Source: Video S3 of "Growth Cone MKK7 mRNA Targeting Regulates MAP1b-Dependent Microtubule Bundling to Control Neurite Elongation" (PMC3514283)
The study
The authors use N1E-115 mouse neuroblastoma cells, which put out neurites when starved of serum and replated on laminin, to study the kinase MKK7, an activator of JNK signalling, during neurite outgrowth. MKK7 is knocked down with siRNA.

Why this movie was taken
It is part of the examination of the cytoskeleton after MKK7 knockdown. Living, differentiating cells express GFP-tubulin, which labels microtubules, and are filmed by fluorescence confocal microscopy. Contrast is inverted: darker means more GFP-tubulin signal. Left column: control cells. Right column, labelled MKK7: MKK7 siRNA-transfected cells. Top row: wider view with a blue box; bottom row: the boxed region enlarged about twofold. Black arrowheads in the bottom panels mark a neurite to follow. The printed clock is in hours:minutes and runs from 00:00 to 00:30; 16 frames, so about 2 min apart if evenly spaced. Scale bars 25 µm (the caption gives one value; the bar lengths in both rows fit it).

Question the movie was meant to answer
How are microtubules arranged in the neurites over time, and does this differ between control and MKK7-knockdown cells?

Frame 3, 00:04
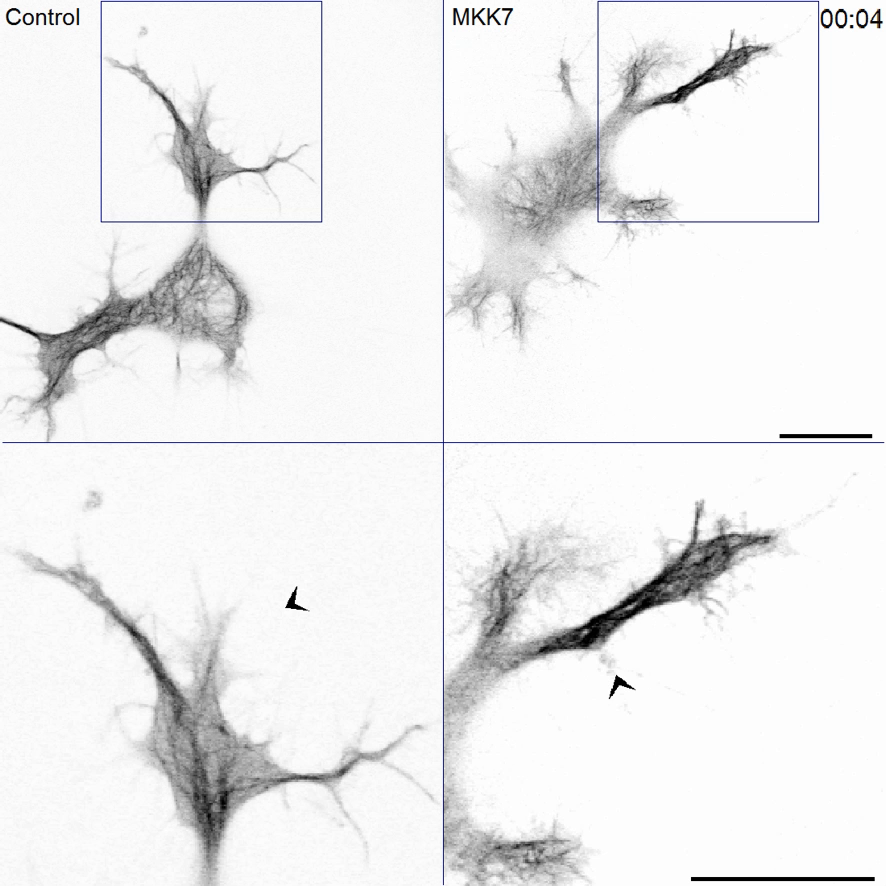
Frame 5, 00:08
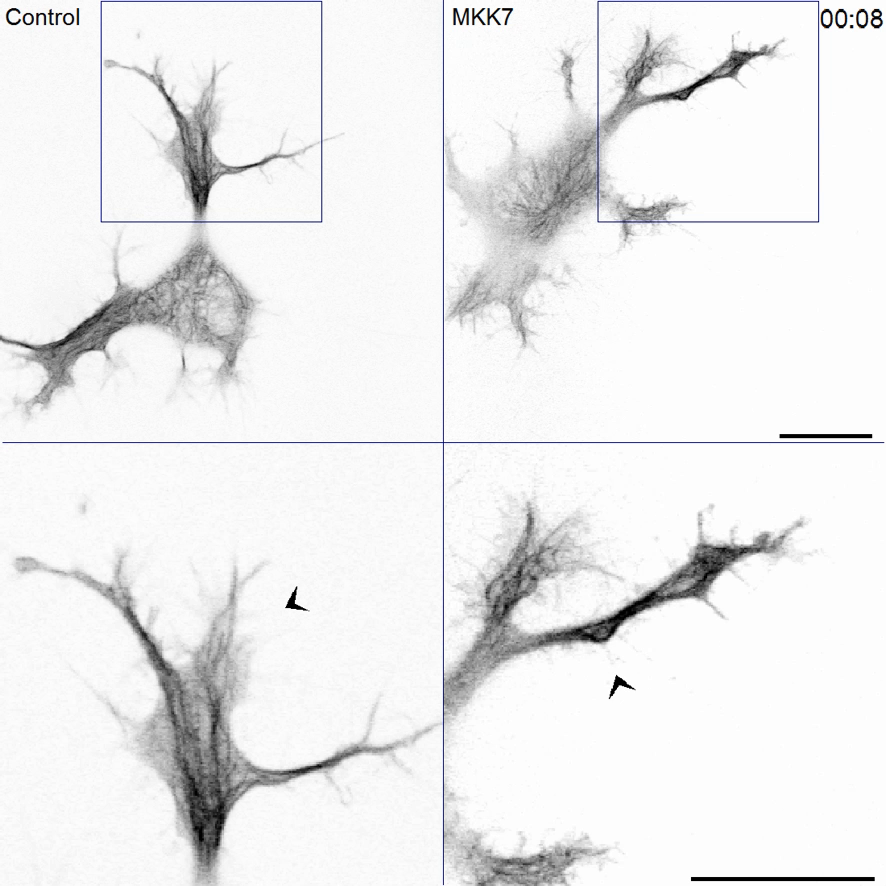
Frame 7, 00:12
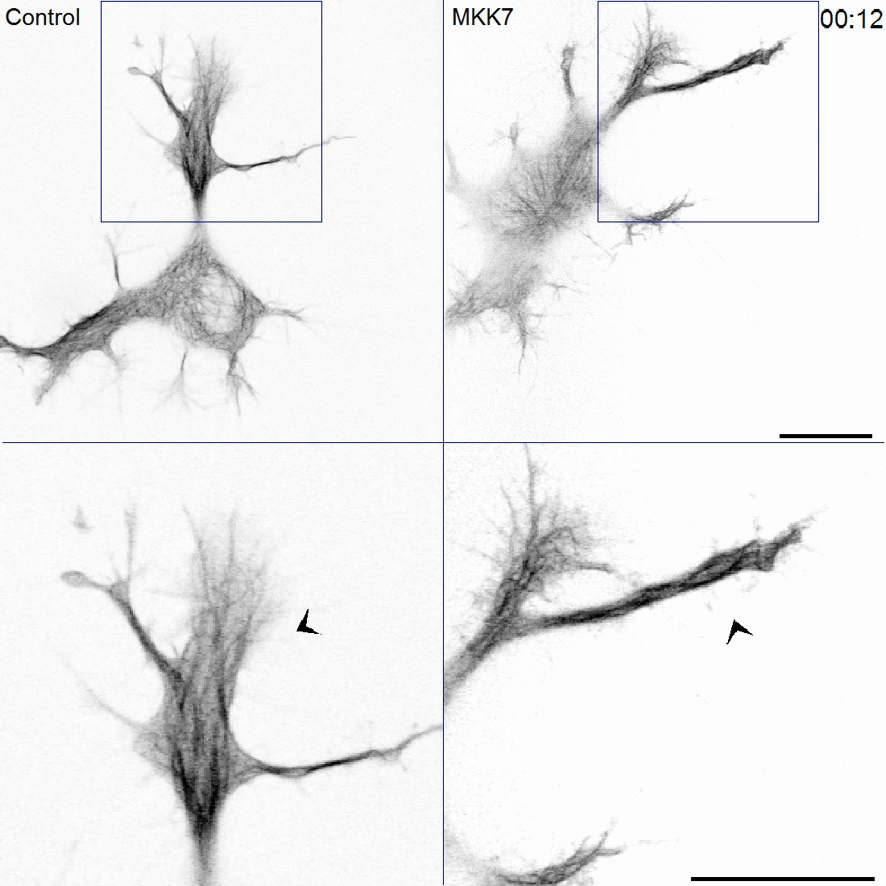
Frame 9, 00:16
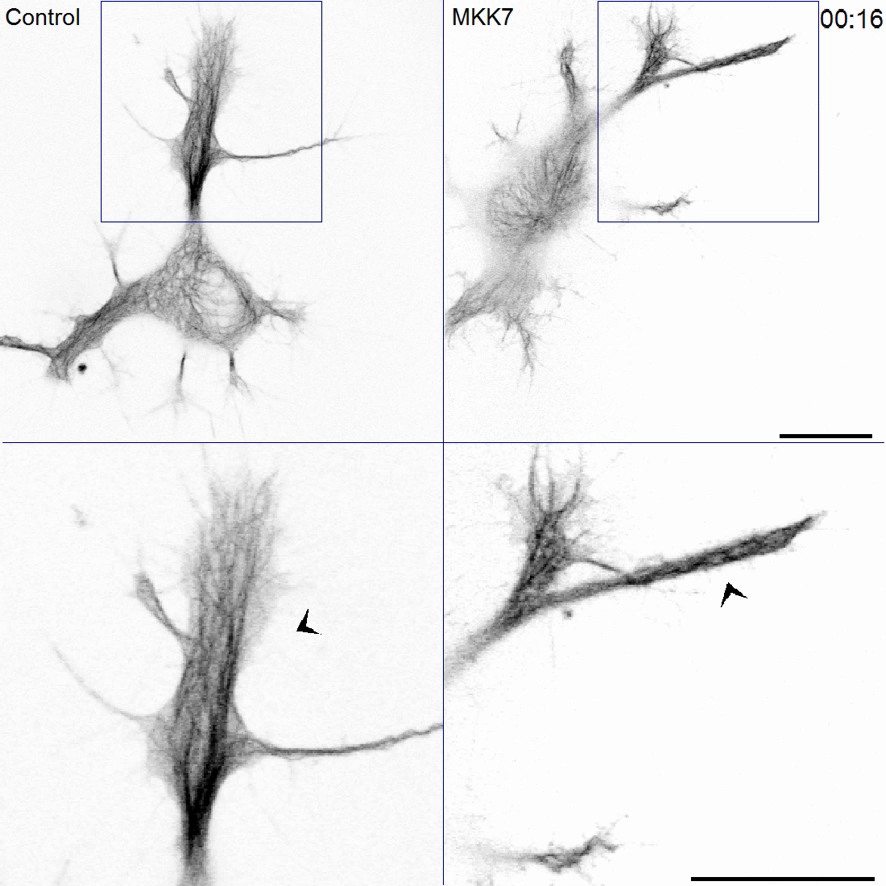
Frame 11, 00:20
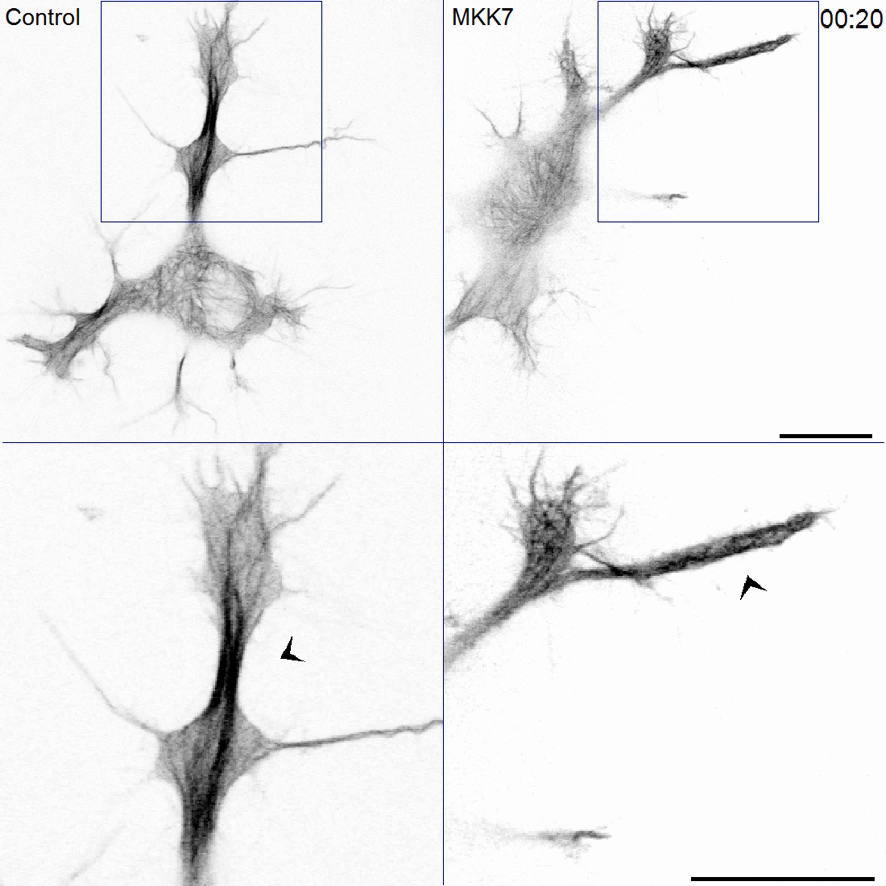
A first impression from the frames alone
A dense zone of microtubules passes outward from the trunk into the new shaft, then fades behind itself. Seen: GFP-tubulin is darkest at the trunk base by about 00:06-00:14. It is dark through trunk and shaft at 00:20-00:22 and mainly in the shaft at 00:24-00:26, when the trunk is a looser set of strands. By 00:30 only the basal half of the shaft stays very dark. By eye the zone moves roughly 20 µm in about 10 min. Inference: compaction behaves like a travelling pulse rather than bundling that simply builds up behind the growth cone. Established elsewhere: actin waves travel along neurites, widen them and admit microtubules, but no actin is labelled here. This would be a microtubule counterpart, with a release phase behind the compaction.

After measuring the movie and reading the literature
Microtubules bundle behind an advancing tip, no pulse
In the one nerve-like outgrowth that could be followed, microtubules were squeezed into a dark bundle behind the growing tip, and although the older stretch nearer the cell body loosened again, the dark zone did not travel outward as a packet with a trailing edge behind it.

The tests that would settle this cannot be run on this file: it has one control neurite, a clipped display, no z-stack and no actin or myosin label. What follows is about that 1 neurite.

As it forms, a broad protrusion full of splayed microtubules moves forward and its rear collapses into a thin shaft where they lie side by side. The first reader proposed that compaction passes outward as a pulse that releases behind itself. I tested that with a kymograph along trunk and shaft.

The first half holds. The trunk base is darkest at frames 5-13 and the shaft from frames 10-13 onward. Darkening starts later further out at 14 of 14 settings, at 1.7-2.5 µm/min, close to the tip's 1.9. The centroid of dark signal moves 13-15 µm, rather than 20.

The trailing edge does not hold. The shaft loses darkness from the tip end first, at 14 of 14 settings, and its proximal part is still dark in the last frame. The trunk also fades first on its shaft side. Both zones are on at frames 10-13, separated in mean density by a wide, paler node. Against this, the trunk as a whole fades before the shaft, and single dark strands cross the node, so a coupled sequence remains possible.

Shaft darkening coincides with narrowing from 9-13 to about 3 µm. The trunk does loosen: measured relative to its moving side branch, its spread grows from 2.2 to 3.15 µm between frames 9 and 13. Its signal does not leave meanwhile; it is flat in a fixed region and rises by about 20% below the branch, partly because frame 9 is clipped. Area above a dark threshold barely changes, so only the darkest strands disperse. Texture contrast is steady, arguing against defocus, but at frames 15-16 the neck pales and focus may contribute.

The best reading is ordinary consolidation of a shaft behind its growth cone, plus re-spreading of the trunk. Its cause is untested. No second case appeared in four other control processes or the knockdown neurite, though those checks were crude.

The source paper reports the bundling and shows this cell in Fig 4G, where the loosened trunk is visible but not discussed. Figure and movie clocks differ about twofold, so speeds may too. Its other tubulin figures are fixed cells. Known actin waves move at similar speed but widen the neurite, the reverse of what is seen here. What is left as new is trunk loosening, seen once.

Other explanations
1. Travelling pulse with a release edge (about 8%). For: outward onset (14 of 14); trunk goes off before the shaft; strands cross the node. Against: offset inward within the shaft (14 of 14), proximal shaft stays dark, both zones coexist.
2. Transport of a tubulin packet from trunk to shaft (about 5%). For: centroid shift. Against: trunk signal flat or rising as the shaft darkens. Clipping keeps this from being exact.
3. Focus change causing the trunk fade (about 7% for frames 10-14; plausible contributor at 15-16). For: neck blurred in every frame, paler further out at 15-16; abrupt base drop at frame 7; trunk signal drops at 15-16; lateral widening could partly be a different plane. Against: trunk fine-texture contrast 0.117-0.130 throughout; signal does not fall before 15.
4. Bleaching or repeated frames (<3%). Wider-view density falls only 18.1 to 17.3; soma mean falls 66 to 42, so some loss or spreading exists. No repeated frames.

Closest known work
Nearest opened: PMC3514283 itself: same cell, bundling during elongation. Left as new: only the trunk loosening while the shaft compacts, 1 neurite.
PMC4805541, Winans 2016 (opened, passages): actin waves at 2-3 µm/min move outward, WIDEN the neurite and leave more microtubules in and behind. Similar speed, but here darkness goes with NARROWING, and no actin label.
PMC5741660 (opened, passages): actin waves with beta-III tubulin raised in and behind them (fixed cells); cites Burnette 2008.
PMC2548298, Burnette 2008 (tried, not in the open collection; title only): myosin II and microtubule bundling in the growth cone neck, by title the closest mechanism.
PMC13538037 (opened, passages): soma-started actin waves relax contractility and permit transient microtubule protrusion; no compaction pulse in passages read.
PMC5544698 (opened, passages): bulk forward movement of microtubules; not testable here.
PMC3705140 (opened, passages): NG108-15 growth cones; narrowing constricts microtubules during retraction.

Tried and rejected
Gaussian extrapolation of clipped shaft profiles: unstable (mass 5,000-14,000 across frames); not used. Junction-referenced kymograph (junction drifts out 5-6 µm and partly back): same onset and offset directions. Junction-referenced trunk regions: loosening survives, constant tubulin does not. Four other control processes in fixed windows: upper-left one fades as it is lost or absorbed, right one darkens (104 to 148) as its area falls then fades, lower-left one fades steadily, lower one thickens; movement through the windows makes this descriptive. MKK7 neurite: dense zone fades near 15-28 µm of its own axis while a side growth cone moves out; the tracker may switch branches. Videos S4 and S2: no tubulin.

